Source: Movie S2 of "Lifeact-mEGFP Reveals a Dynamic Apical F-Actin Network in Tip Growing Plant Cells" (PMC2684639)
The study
The authors test Lifeact-mEGFP, a 17-amino-acid yeast peptide fused to a green fluorescent protein, as a probe for actin in living moss protonemata and in lily and tobacco pollen tubes. These cells elongate at one end (tip growth), which requires actin. Earlier live probes often altered growth or bundled actin, and gave inconsistent pictures of the tip.

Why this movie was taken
It is the tobacco example in a set of time-lapses of growing cells from the three species. A Nicotiana tabacum pollen tube, transiently transformed by particle bombardment, expresses Lifeact-mEGFP from the pollen promoter Lat52. No drug was added. There is one greyscale panel: brighter means more probe, which binds filamentous actin but can also label unpolymerised actin. Laser scanning confocal, a single medial optical plane rather than a projection; image sequences were deconvolved. One frame every 5 s, clock printed from 0 to 245 sec. Scale bar 10 µm.

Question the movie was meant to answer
How is actin arranged in the tip and the shank of a living tobacco pollen tube, and does that arrangement change over time?

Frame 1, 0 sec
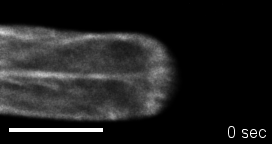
A pollen tube is a single cell that carries sperm toward the ovule, lengthening only at its dome by fusing secretory vesicles with the apical membrane while turgor stretches the soft new wall. In angiosperm tubes generally, myosins haul organelles along long actin bundles in the shank, forward at the cortex and back through the centre, while a finer, fast-turning-over array near the apex is thought to steer vesicles to the growth site. That apical array is the disputed part, because earlier probes gave conflicting pictures, so the movie asks how Lifeact-labelled actin is arranged there and how stable it is.

At this moment the tube, about 9 µm wide, is strongly polarised. In the shank, actin forms lengthwise cables: cortical strands along both flanks and a prominent axial bundle that fades as it nears the dome. Behind the tip, two weakly labelled regions flank that bundle, probably cytoplasm with few filaments, or organelles that exclude probe. The dome itself holds a patchy, mottled band a few micrometres deep that dims toward the extreme apex. Short filaments could produce it, but so could unpolymerised actin in the vesicle-rich cytoplasm. A single frame cannot show whether the tube is growing; advance of the dome will.

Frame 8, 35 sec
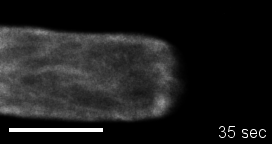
The tube is growing slowly while its actin rearranges. The dome gains about 0.5 µm in 35 s (roughly 0.9 µm/min), unevenly: the shoulders advance 0.6-0.9 µm but the pole only about 0.4 µm, nearly all of it in the first 20 s. The tip therefore becomes blunter. The mottled band stays just behind the apex, so the cell is probably renewing or carrying this zone forward as new wall is added, but it dims by about a tenth relative to the shank. Its patches differ between frames, fitting rapid turnover but not proving it, since diffusing unpolymerised actin or moving vesicles could also alter them.

The axial bundle is much less durable. It stays continuous through 10 s, is thin and broken by 20 s and is largely lost from this plane by 25 s. Short segments and a faint curved strand then appear off its former line. Severing or unbundling could explain this, but streaming could equally have pushed the bundle out of the thin optical section. The cortical label along both flanks persists throughout. The pole barely advances once the bundle has gone, so this interval cannot show whether growth needs that cable; a causal link is equally unproven.

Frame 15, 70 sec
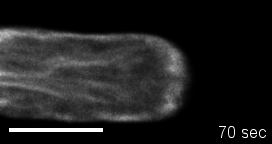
The tube elongates nearly twice as fast as before while rearranging its actin: the dome advances about 1 µm in 35 s (roughly 1.7 µm/min), and the apical band advances with it. The band also brightens by about a fifth relative to the shank, mostly between 40 and 50 s, so the cell is probably adding filaments to this zone or recruiting more actin to it. The band persists as a zone but its form does not. It passes from irregular patches to a broad crescent by 50 s, a thin arc at 65 s, then two lobes on the shoulders with a weak gap at the pole. Remodelling within 5 s suits fast filament turnover, though vesicle movement or unpolymerised probe could contribute.

In the shank, axial actin returns. Only faint pieces show through 45 s, then short segments, a long strand at 65 s, and several strands that spread toward the tip at 70 s. The earlier loss was therefore reversible. Growth is well under way at 45-60 s, before a long strand is back, so it does not need a continuous axial cable in this plane. Cables may re-bundle, elongate or drift back into this thin plane; 5 s sampling cannot separate these. They fade out behind the weakly labelled subapical cytoplasm, so no continuous cable joins them to the apical band here.

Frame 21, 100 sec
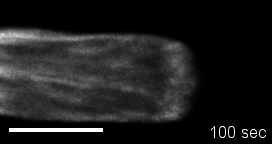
The tube keeps elongating, its dome advancing roughly 0.7 µm in 30 s (about 1.5 µm/min), while axial actin is reorganised rather than simply rebuilt. The several strands at 70-75 s give way to two oblique ones at 80 s, then broken segments at 85 s. By 90 s one long bundle dominates, forked toward the tip, and by 95 s it is broader, with a fine extension forward. Bundling of neighbouring strands could do this, but streaming of cables through the thin optical plane remains possible.

At 95-100 s, fine strands cross the weakly labelled subapical zone almost to the apical band. The separation noted earlier is therefore not fixed, though a physical link is unresolved.

The band's gap at the pole has largely closed by 75 s, so it was a transient state. The band remains a crescent but dims steadily from about 80 s, and by 100 s it is broader and about a fifth weaker relative to the shank, with a faint apex ahead of it. The dome advances through this fading. Net filament loss could explain it, as could redistribution of unpolymerised probe; bleaching alone does not, because the shank label falls much less. Cortical actin persists along both flanks.

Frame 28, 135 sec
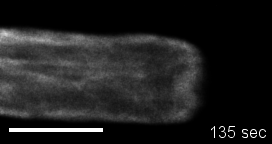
The tube keeps elongating, the dome gaining about 0.7-0.9 µm in 35 s (roughly 1.2-1.6 µm/min), so its rate is not clearly different from before.

The apical band fades further, then starts to recover. Relative to the shank it falls by 120 s to about two-thirds of its 70 s strength, and by 135 s it is back only to its 100 s level. Its pattern keeps changing: a bright patch near the pole at 105 s, strongest on the shoulders at 110 s, a weak arc at 120 s, and two patches with a weak stretch near the pole at 125 s. It becomes a thin arc by 130 s, then thickens at the pole. Net loss and regrowth of apical filaments within a maintained zone fits best, with redistribution of unpolymerised probe still possible. The tube continues to grow with the band at its weakest.

In the shank, the dominant bundle gives way to changing strands: a straight one at 120 s, forked ones at 125-130 s, and two diverging ones at 135 s. These now fade about 3 µm short of the band, so the strands that nearly reached it at 95-100 s were transient in this plane. Cortical actin persists along both flanks.

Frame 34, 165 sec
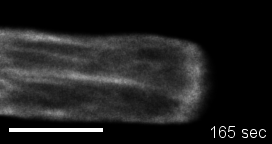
The tube keeps elongating, its dome gaining about 0.6 µm in 30 s (roughly 1.2 µm/min), while its apical band recovers and axial actin passes from scattered strands to one dominant bundle. Relative to the shank the band brightens by about a fifth between 135 and 140 s and stays strong through 165 s, as a continuous arc with a bright patch beside the pole at 150 s. So abrupt a gain fits a burst of filament assembly or recruitment of actin to the tip, though a single plane cannot separate these. The shank does not brighten with it, which argues against a general focus change.

At 140 s thin axial strands diverge toward the tip, and by 145 s they are diffuse. An oblique strand shows at 150 s, only a short bright segment at 155 s, a longer, splayed one at 160 s and a continuous bundle at 165 s. Its visible front lies about 5 µm farther forward than 10 s earlier, so elongation alone would have to be fast; bundling of existing filaments or streaming into the plane probably contributes. A faint extension curves from this bundle toward one shoulder of the band, so near-contact recurs, although a physical link remains unresolved. The band had recovered before this bundle formed.

Cortical actin persists on both flanks, but individual stretches brighten and fade, suggesting that its cables rearrange too.

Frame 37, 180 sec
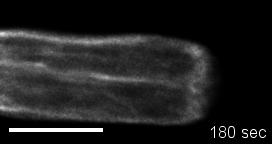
The tube keeps elongating, its dome gaining roughly 0.5 µm in 15 s (about 2 µm/min, uncertain over so short a span), while the axial bundle remains in this plane and changes form. At 170 s its rear part splits around a small, weakly labelled gap, and by 175 s the strands have closed into one kinked bundle. Lateral zippering could do this, as could an organelle passing between them. By 180 s the bundle looks like overlapping segments, with a bright bend at the rear, a thin straight strand ahead and a faint oblique branch toward one flank. Bending and shifting of this kind fit streaming forces acting on cables.

The bundle's faint front reaches the rear of the apical band at 170 s and nearly does so again at 180 s, so close approach is recurrent, though attachment remains unresolved. The band itself begins to dim, by about a tenth relative to the shank, as it goes from broad and diffuse at 170 s to a narrower arc, brightest on one shoulder, by 180 s. It thus weakens while an axial bundle points straight at it.

Cortical actin on the flank nearest that shoulder becomes a sharper, more continuous line, probably through bundling or a cable moving into the plane.

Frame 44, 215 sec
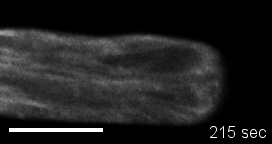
The tube keeps elongating, its dome gaining roughly 1.1 µm in 35 s (nearly 2 µm/min), while its axial actin goes from one bundle to many strands. At 190 s a single sinuous bundle runs to the rear of the apical band, but at 195 s its visible front stops about 3 µm short. By 200 s it has splayed, and at 205 s it is two parallel strands at the rear with separate pieces ahead. A broad, forked bundle at 210 s gives way to faint, dispersed strands by 215 s. Unbundling fits this sequence, although streaming through the plane could also separate the strands. Total shank label does not fall as they disperse, so actin is redistributed rather than lost from the plane. Growth does not measurably slow.

The band is weak again. It passes from a bright patch near the pole at 185 s to a broad, dim zone at 210 s, then to two lobes with a weak stretch between them at 215 s, resembling the patterns at 70 and 125 s. It is then about a quarter weaker relative to the shank than at 165 s, the second such fading since the strong band at 70 s.

Cortical actin also becomes more diffuse, so its sharper line at 180 s was temporary, probably through loosening of its cables or a slight focus shift.

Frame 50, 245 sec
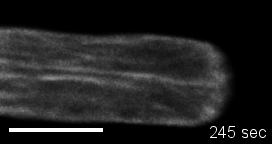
The tube keeps growing, its dome gaining roughly 0.8 µm in 30 s (about 1.6 µm/min), while its apical band recovers and its dispersed axial actin gathers into long cables again. Between 215 and 220 s the band's weak stretch closes and the band brightens by about a quarter relative to the shank, as abruptly as at 140 s. It then stays strong, varying between smooth and patchy arcs.

Faint axial strands at 220 s become broken pieces and a kinked bundle at 225 s, then two distinct cables by 230 s. These lie about 2 µm apart in mid-shank at 230 s and 1-1.5 µm apart from 235 s on. That fits lateral zippering, attributed in pollen tubes to bundling factors such as villin and fimbrin (PMC4287052), but streaming could also push cables together, and at 5 s sampling they may not be the same two.

Actin strands also meet the band more clearly than before. At 225 s a strand ahead of the kinked bundle runs into the band's brightest patch, off the pole. Another cable reaches the band's rear at 240 s and appears to enter it near the pole at 245 s. One optical plane cannot prove attachment. Across the movie, the cell therefore maintains apical and cortical actin zones while their patterns rearrange within seconds, and its apical band weakens and recovers over roughly 80 s.

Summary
A pollen tube lengthens by delivering wall and membrane material to its dome, and in other work actin cables carry organelles along the shank while dynamic apical actin, polymerised from the apical membrane (PMC7744591), is thought to help position vesicles. This tobacco tube grew throughout, its dome advancing about 6 µm in 245 s (roughly 1.5 µm/min), slow beside the more than 5 µm/min reported for tobacco tubes with little Lifeact (PMC5540898). A Lifeact-labelled band moved with the dome. It changed pattern within 5 s, from mottled to crescents, arcs and shoulder lobes, and its strength relative to the shank rose and fell: strong at 50-85, 140-165 and 220-245 s, weak near 30-40, 95-130 and 185-215 s. Cortical actin persisted along both flanks, though stretches of it sharpened and faded. Axial actin changed most. One bundle was largely lost from the plane by 25 s, strands returned by 65-70 s, single bundles dominated at 90-100 s and 165-190 s, strands dispersed by 215 s, and long cables re-formed by 230 s. The pole barely advanced just after the first bundle was lost, but growth was under way at 45-60 s before a long strand returned, so it did not require a continuous axial cable in this plane.

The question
The movie answers this partly. The shank contains lengthwise cortical actin and variable axial cables, while an apical band, strongest about 2 µm behind the dome's edge, spans the tube, with weakly labelled cytoplasm between (0, 70, 135 s). The arrangement clearly changes: the zones last, but their patterns alter within 5-10 s and the band's strength over tens of seconds. Cables sometimes cross the subapical gap (95-100, 170, 190 s), most convincingly at 225 and 245 s. The pattern may not be general. In faster tobacco tubes a fringe lies about 5 µm behind the apex (PMC5540898), and the study's untreated lily tube has bright collars on its flanks instead of a band across the pole. The movie does not establish that the band is filamentous, because unpolymerised actin could contribute. Nor does a single optical plane separate assembly, severing and bundling from cables drifting in and out of view, or prove attachment.

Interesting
1. The apical band weakened and recovered about every 80 s, with recoveries of a fifth to a quarter within 5 s at 140 and 220 s, while the shank did not follow. This might be periodic apical actin assembly; growth rate showed no clear match. The swings are secure, but about three cycles make the rhythm provisional. Longer movies with a membrane marker, an exocytosis reporter and a calcium sensor could test it. Weak stretches near the pole (70, 125, 215 s) occurred with both strong and weak bands.

2. Axial strands approached the band repeatedly, and appeared to enter it at 225 and 245 s. Cables might grow from apical filaments, or the band might capture cables or be pushed against them. Recurrence is fairly secure, attachment is not. In other tobacco tubes, fibres reach from shank to fringe in under a fifth of cells (PMC5540898). Fast volumetric imaging, photobleached marks and labelled formin could distinguish these.

3. A bright apex does not by itself mean growth. The study's latrunculin-treated lily tube advanced only about 0.1 µm/min yet kept a bright rim at its tip, and this tobacco tube grew with its band at its weakest (120 s). Apical actin might set where vesicles fuse more than how fast the cell extends. Confidence is low, since species, drug and position of the label differ. Graded latrunculin on tobacco tubes, with growth and band strength tracked together, would test it.

